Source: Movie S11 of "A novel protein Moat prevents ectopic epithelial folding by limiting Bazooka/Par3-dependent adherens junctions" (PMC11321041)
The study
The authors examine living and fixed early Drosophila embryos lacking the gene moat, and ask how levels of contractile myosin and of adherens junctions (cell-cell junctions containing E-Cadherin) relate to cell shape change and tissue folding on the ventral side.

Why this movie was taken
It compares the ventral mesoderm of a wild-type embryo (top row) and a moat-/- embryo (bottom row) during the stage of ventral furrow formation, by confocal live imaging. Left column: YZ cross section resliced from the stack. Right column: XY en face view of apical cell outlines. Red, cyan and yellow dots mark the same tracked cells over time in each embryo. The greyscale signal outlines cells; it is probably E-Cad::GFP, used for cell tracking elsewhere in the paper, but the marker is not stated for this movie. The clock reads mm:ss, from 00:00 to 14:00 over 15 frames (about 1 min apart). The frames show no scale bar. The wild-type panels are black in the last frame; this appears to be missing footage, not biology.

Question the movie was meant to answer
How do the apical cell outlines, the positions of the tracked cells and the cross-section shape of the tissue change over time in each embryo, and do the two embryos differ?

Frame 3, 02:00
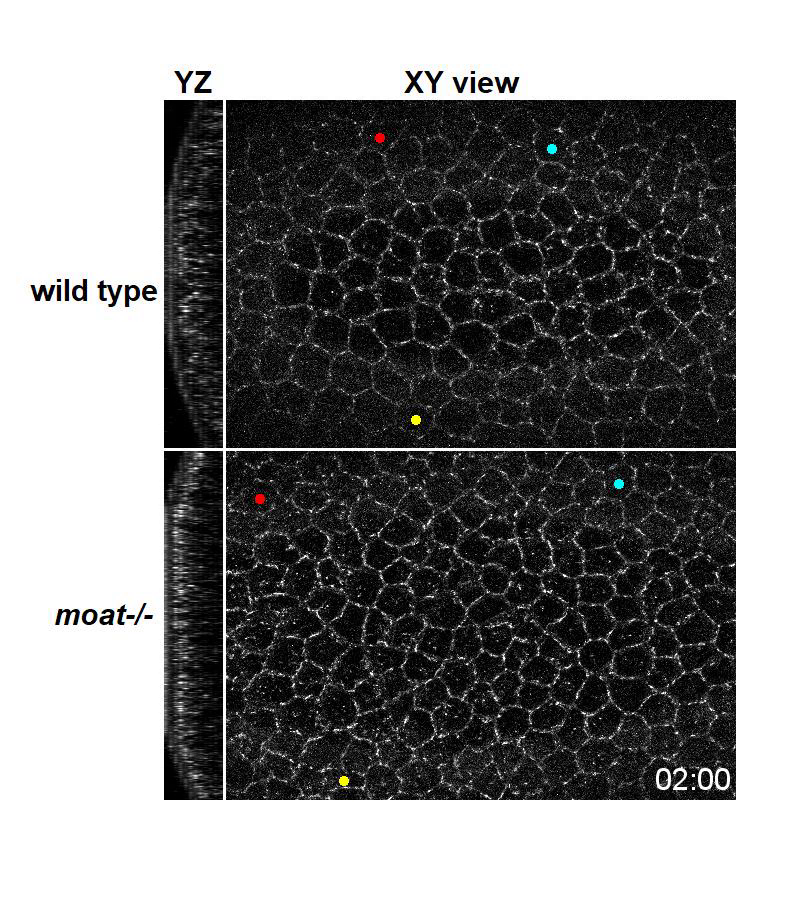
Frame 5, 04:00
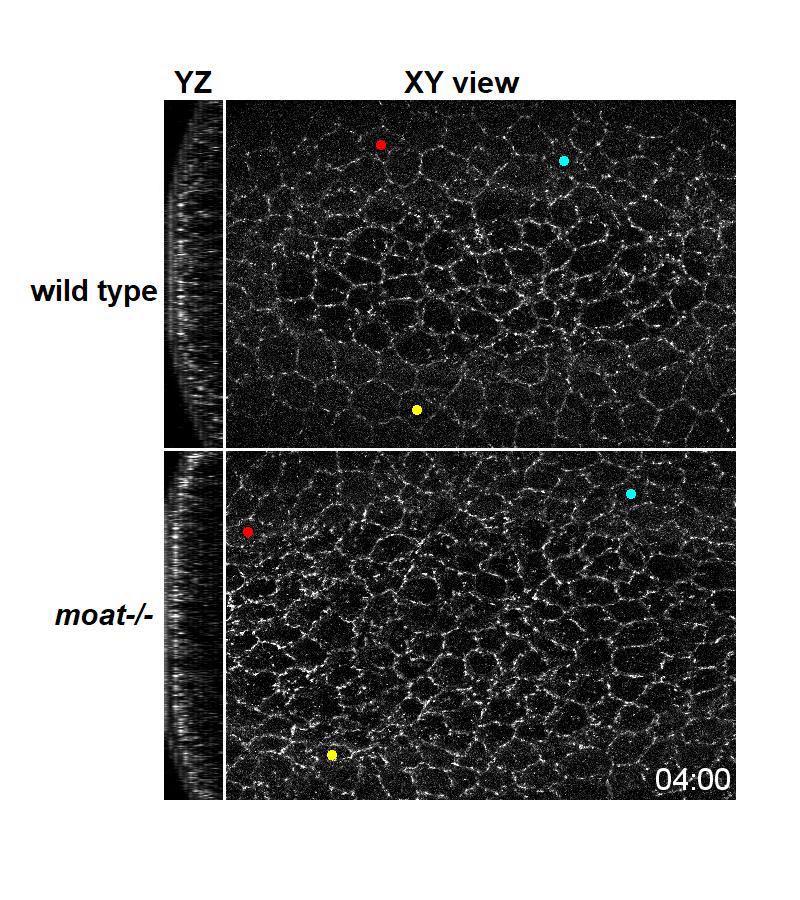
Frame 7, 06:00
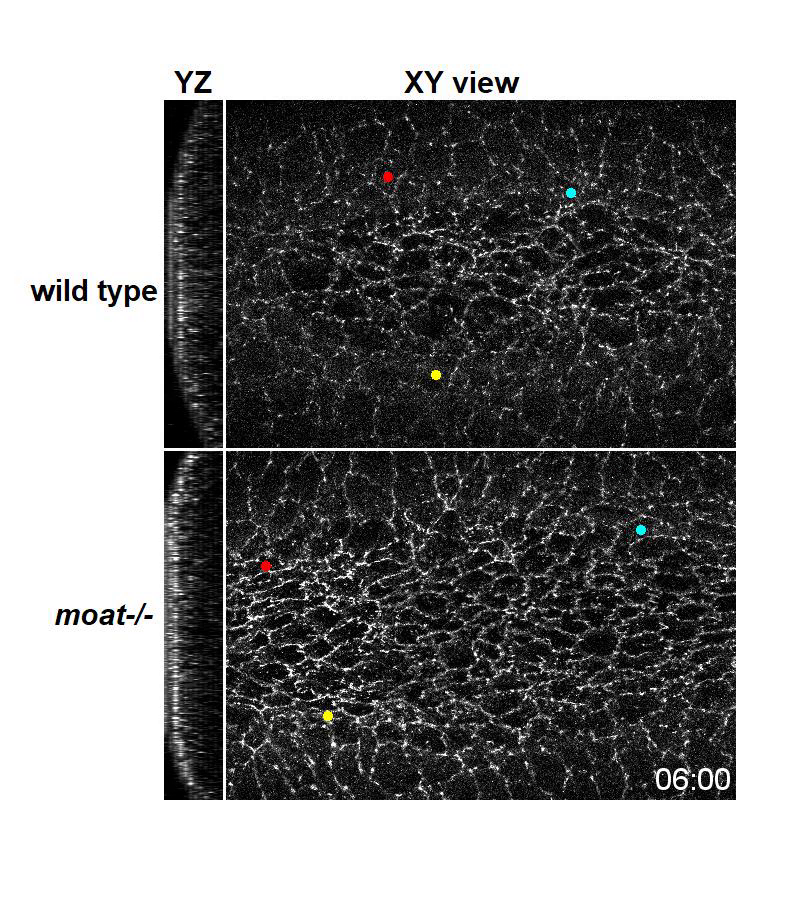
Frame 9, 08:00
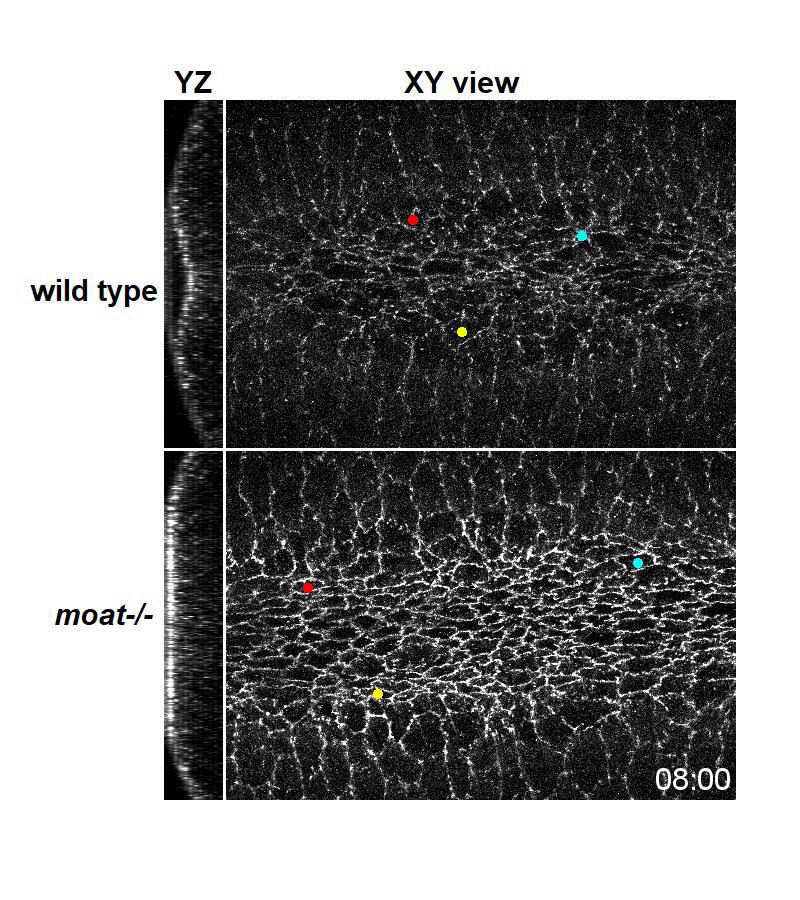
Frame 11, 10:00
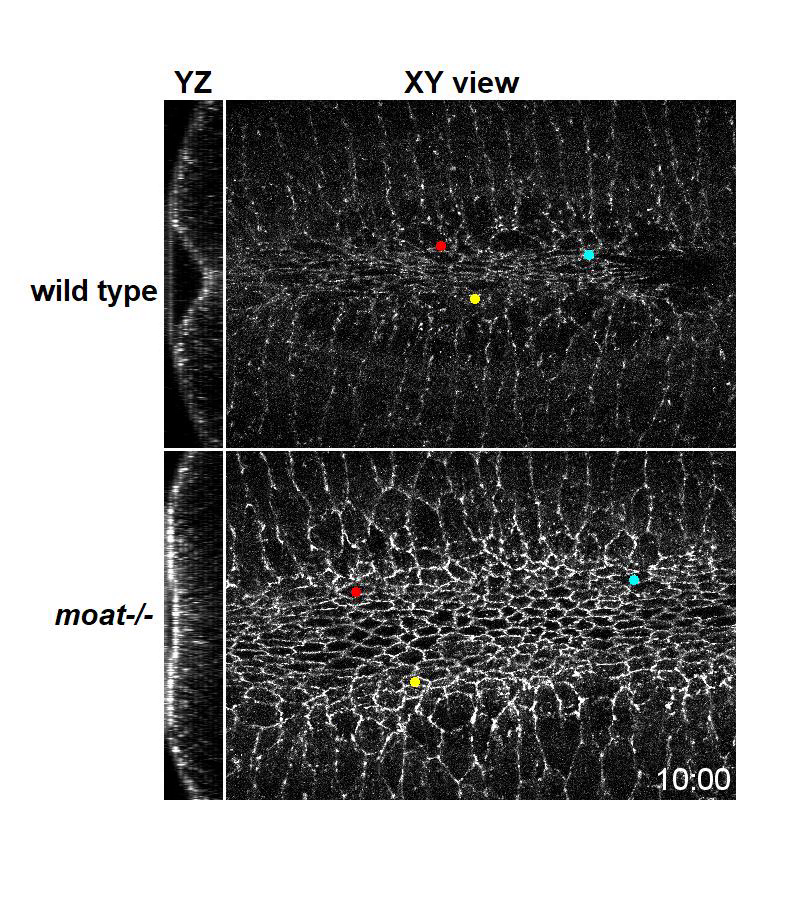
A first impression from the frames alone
Mutant convergence has two phases with a near-stall just as bending starts. The mutant flanks close quickly from about 03:00 to 07:00 and slow steadily to a minimum around 11:00-12:00 (only a few percent per minute). They speed up again to 14:00 as the trough deepens. Wild-type flanks show no such stall up to their last footage at 10:00. The minimum coincides with the first clear dent, as expected if in-plane contraction reaches a force balance and a separate bending step then takes over. Inference: the mutant may expose two drives that overlap in wild type. The position differences near the minimum are small, so tracking error matters.

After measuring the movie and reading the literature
Mutant fold stalls, then resumes as it bends
In the one fly embryo lacking moat that is shown, ventral cells move quickly toward the midline, nearly stop while only a shallow dent forms, and then appear to speed up as the tissue folds; the paper already describes the stall, and it is unresolved how much of the late speed-up is just tissue tilting out of the image plane.

When the Drosophila mesoderm folds, ventral cells shrink their outer faces, draw their neighbours toward the midline, and the sheet then bends inward. The claim was that without moat this convergence has a fast phase, a near-stall as bending starts, and a second fast phase.

Three things cannot be tested here: mechanism, because the movie carries no myosin or force measurement; repeatability, because 0 of 5 other movies opened cover this stage; and the true surface distance, because z scale and slice position are not given.

The pattern itself is real in 1 of 1 mutant embryo. Both dot pairs converge at up to 17-20% per minute, slow to 3-4% at 10:00-12:00, and recover to 10-18%. Flow measured without the dots gives 19% at peak, 6.0% (5.0-6.6) at the minimum and 17% at the end, in both image halves. This is a slow-down to a third of peak, not a halt. The dent appears at 09:00-10:00, 1-2 minutes before the minimum. The single wild-type embryo shows no comparable relative stall, but its absolute speed also falls, and it is filmed only to 10:00.

The interpretation is partly supported. Slow-down near the shallow-dent stage followed by folding is seen. Two separate drives are not. A tilting sheet narrows in the flat view without contracting. Along the cross-section with equal scales, the red-yellow band still speeds up, 1.7, 6.4, 10.5, 8.5% per minute, against 3.4, 7.1, 13.2, 16.8% in projection; if z is compressed twofold, the last-minute rise vanishes. So tilt contributes, by an unknown amount. Field edges keep closing during the slow-down, dip to 21 px/min at 11:00-12:00 and return to 36. This would fit ectodermal push, flank recoil or curvature equally. Wild-type edges also outrun the marked cells once the furrow deepens, so this is not clearly mutant-specific.

The source paper says outright that mutant movement toward the midline stalls with only a shallow furrow, and measures a 2.5 min mean delay to 5 µm (N = 10 and 11), attributing it to a broadened constriction gradient. This embryo looks slower than the mutant median, so the stall's size may not be typical. Outside the source, the nearest result is the pause at a small indentation after lateral-ectoderm disruption; myosin inhibition and modelling papers give the same two-step idea.

The observation is correct, its core is already in print, and what is left is a rate curve from one embryo.

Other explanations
Not mutually exclusive.
1. Tilt causes most of the late rise, no new drive (about 45%). For: a check with compressed z. Against: with equal scales the arc still re-accelerates. It cannot cause the slow-down, when mean tilt is 0-9 degrees.
2. A separate drive such as ectodermal push takes over (about 35%). For: field-edge closing dips to 21 px/min [18-25] at 11-12 and rises to 36 [33-38] at 12-13, together with the band. Against: edges close throughout (27-30 px/min at 8-11 min), so the motion does not begin at the minimum; recoil of stretched flank cells or embryo curvature could give the same values.
3. Myosin falls then recovers (about 15%): untested here. Myosin knockdown slows constriction without a pause in PMC9081377, which speaks against simple weakness.
4. Tracking error (under 5%): against it, dot-free flow and noise simulation.
5. An individual slow embryo sets the size of the stall (about 25%): it reaches about 5 µm near 13 min if z is isotropic, later than the mutant median of about 11 min; range 8.5-14, overlapping wild type.

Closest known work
PMC11321041 (source, opened passages): same stall in the same embryo; lacks only rate curves and the late speed-up.
PMC9081377 (opened passages): nearest outside paper. Disrupting lateral ectoderm causes a pause at a small indentation (Delta T 4.7 to 22.9 min, N = 3 and 5); zip RNAi does not; the model has ectodermal compression overcoming the pause. Differs: ectoderm disrupted rather than junctions raised.
PMC8896829 (opened passages): bistable two-step folding; myosin inhibition near the transition pauses invagination about 5 min (n = 4) before it resumes. Differs in perturbation.
PMC9187723 (opened passages): contraction and flattening, then abrupt buckling with a new mechanical balance; no moat.
Heer et al. 2017 is cited by the source, not found or opened.
Left as new: only a per-minute rate curve in one moat embryo, and continued lateral inward motion during its slow-down.

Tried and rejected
My first draft said most of the late speed-up is tilt; the sensitivity test did not uphold that for equal scales, so the claim is withdrawn to 'some, amount unknown'. The earlier arc values averaged the upper two dots, and at 14:00 used a guessed cyan position; replaced by separate pairs. Threshold depth estimator replaced by ridge tracing. Locating the YZ slice in X failed. Wild-type flow after 07:00 set aside as unreliable. Frame duplication, dot error and AP drift rejected as causes.

